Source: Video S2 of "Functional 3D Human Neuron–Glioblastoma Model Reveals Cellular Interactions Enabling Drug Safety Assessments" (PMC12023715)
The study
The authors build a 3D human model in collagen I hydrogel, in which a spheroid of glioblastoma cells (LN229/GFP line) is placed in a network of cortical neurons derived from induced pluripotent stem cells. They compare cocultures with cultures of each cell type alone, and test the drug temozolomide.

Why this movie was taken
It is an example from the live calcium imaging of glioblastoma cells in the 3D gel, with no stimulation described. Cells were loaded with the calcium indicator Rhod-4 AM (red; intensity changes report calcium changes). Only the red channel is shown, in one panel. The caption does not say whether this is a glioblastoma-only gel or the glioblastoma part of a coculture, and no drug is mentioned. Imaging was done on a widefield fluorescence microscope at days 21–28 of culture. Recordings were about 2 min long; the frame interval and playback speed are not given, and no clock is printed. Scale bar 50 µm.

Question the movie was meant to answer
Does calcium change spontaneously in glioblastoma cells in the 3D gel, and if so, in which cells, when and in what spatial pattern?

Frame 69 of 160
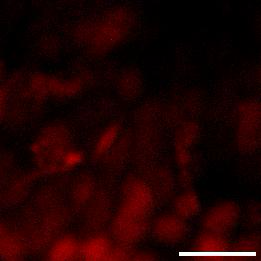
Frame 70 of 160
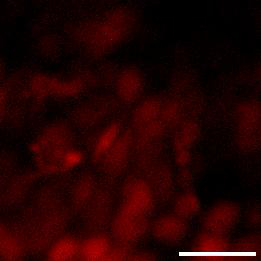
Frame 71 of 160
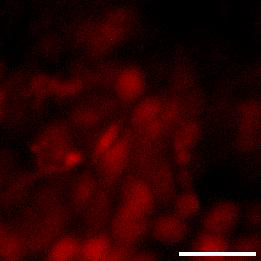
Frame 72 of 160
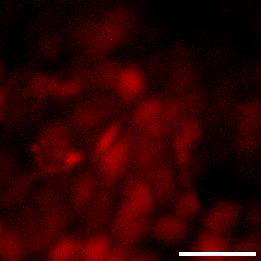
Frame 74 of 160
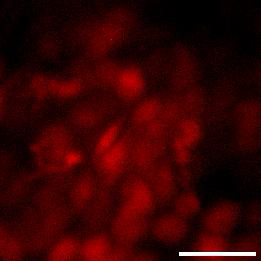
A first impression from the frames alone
Half-rise times fit a nearly constant front speed, which sits poorly with simple dilution from one burst. From the noted half-rise times (about 20 µm by frame 70, 40–50 µm at 73, 65–70 µm at 76–78) and body loss near 67, distance grows almost linearly, about 7 µm per frame. The earlier notes described slowing, using the visible edge, so the two measures disagree. Known: a fixed threshold in a substance diffusing from one instantaneous point release should slow and then stop. Inference: near-constant speed would point to regeneration, for example ATP-induced ATP release or coupled IP3 signalling, after a point trigger. Few distances, coarse sampling and different cell rise times make this tentative.

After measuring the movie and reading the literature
Steady-looking calcium wave does not require a relay
In one glioblastoma calcium wave the half-rise times line up at a nearly constant speed, but distant cells also rise more slowly, and diffusion from one point gives the same straight line, so that line is not evidence that cells relayed the signal.

The decisive tests, blocking ATP or gap junctions and marking dead cells, cannot be run on a movie, and there is one event. What follows concerns timing in that event.

A small bright body among the glioblastoma cells disappears over frames 66-69. Calcium then rises outward from that place. The first reader found half-rise times nearly linear with distance and argued that one diluting burst should not do this.

The timing is right. Beyond 28 um half-rise advances at 8.8 um per frame, R2 0.999, extrapolating to frame 67.0; 41 cell-like spots give 8.0.

The inference fails. Half-rise is a fair clock only if cells rise alike, and here the 20-80% rise lengthens from 3 to 9 frames between 8 and 80 um. A fixed-brightness front slows at 4 of 4 levels, with exponents 0.53-0.76, whereas simulated constant-speed waves with the same dimming and haze give 0.98-1.13. A single point release with graded cell responses yields the same straight half-rise line, 8.8 um per frame, R2 0.997, and the same lengthening. It beats a constant-speed wave in 4 of 4 sectors. The comparison classified 8 of 8 simulated constant-speed and 4 of 4 simulated diffusion waves correctly.

Several results count against a purely passive account. Only 28 of 39 individual spots prefer diffusion, and both models fit spots poorly. With amplitudes left free, the spot-fitted model predicts almost no signal at 64 um, where the data keep about half. Constraining amplitudes rescues it (rms 0.029 against 0.061 for constant speed), but only with about half the light treated as broad haze at the limit allowed. The two lowest-level fronts slow less than a square root. Partial relay, or fast coupling within 28 um, was not fitted and remains possible. I put mainly passive spread at about 65%.

Seen: the vanishing body, outward spread, slower distant rises. Untested: whether the body burst, what was released, and whether cells added to it. The diffusion constant is loose, about 70-265 um2/s if the file spans two minutes.

The source paper describes a wave propagating through the cell network, without speed, map or mechanism. The nearest paper opened, on astrocytes, already shows passive distal ATP spread; only the setting is new. The useful lesson is modest: half-rise linearity alone is no evidence for regeneration.

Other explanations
1. Regenerative wave, constant speed, shared waveform. For: linear half-rise; 11 of 39 spots fit it better. Against: worse in 4 of 4 sectors and with amplitudes constrained; start falls at frames 62-65, before body loss; front exponents wrong at 4 of 4 levels. About 5%.
2. Mixed: point release plus partial relay (ATP-induced ATP release, or gap junctions within 28 um) with passive spread. For: large distal amplitude, near-simultaneous inner zone, fronts at +6 and +12 between linear and square root. Against: not needed for timing. Never fitted, so not excluded. About 25%.
3. Constant speed with rises that slow with distance. Fits nearly as well without amplitudes (rms 0.0175-0.022), but speed runs to infinity; rms 0.039 v 0.029 with amplitudes constrained. Descriptive only.
4. Haze causes the slow distal rise. Against: rival 1 with haze still fails, and locally background-subtracted spots slow too (Spearman 0.75). But haze strongly affects distal amplitude and onset.
5. Focus or lamp jump: ordered spread, drift at most 0.1 px. Under 1%.

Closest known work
NEAREST: PMC5640625 (passages opened), astrocyte waves. Same: distal spread by passive ATP diffusion without regeneration, 9.3 um/s. Differs: mechanical trigger, fast gap-junction proximal zone (22.6 um/s), pharmacology. Left as new: only the setting, one unprompted wave in a glioblastoma 3D gel starting where a body vanishes.
PMC13738708 (abstract passage opened): endothelial single-cell laser injury; fast front that slows and stops at 197 um, kinematics consistent with ATP diffusion. Differs: injury, cell type.
PMC2857883 (passages opened): A549 and PC3 cancer-cell waves after scraping, injury-released nucleotide needed; includes a feedback promoting ATP release, which supports rival 2.
PMC8307140 (passages opened): ATP bursts attributed to single lysing A549 cells, peaking within 5-10 s; no neighbour calcium wave.
PMC5769656 (not opened, abstract): membrane disruption and Ca2+ in neighbouring MDCK cells.

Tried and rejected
Locally subtracted spot onsets: too noisy (rms 3-5 frames). Tangent onset: nearly flat with distance (76 um/frame). Free per-spot onset plus rise: no identifiable speed. Square-root onset with a fixed waveform also fits poorly (rms 0.052), so onset law alone does not decide. Saturating readout, 2D spread and slower release gave no better fit to amplitudes (8 of 8 variants rms 0.029). Matching a Fig. 4a trace to this movie failed. A partial-relay model was not fitted.

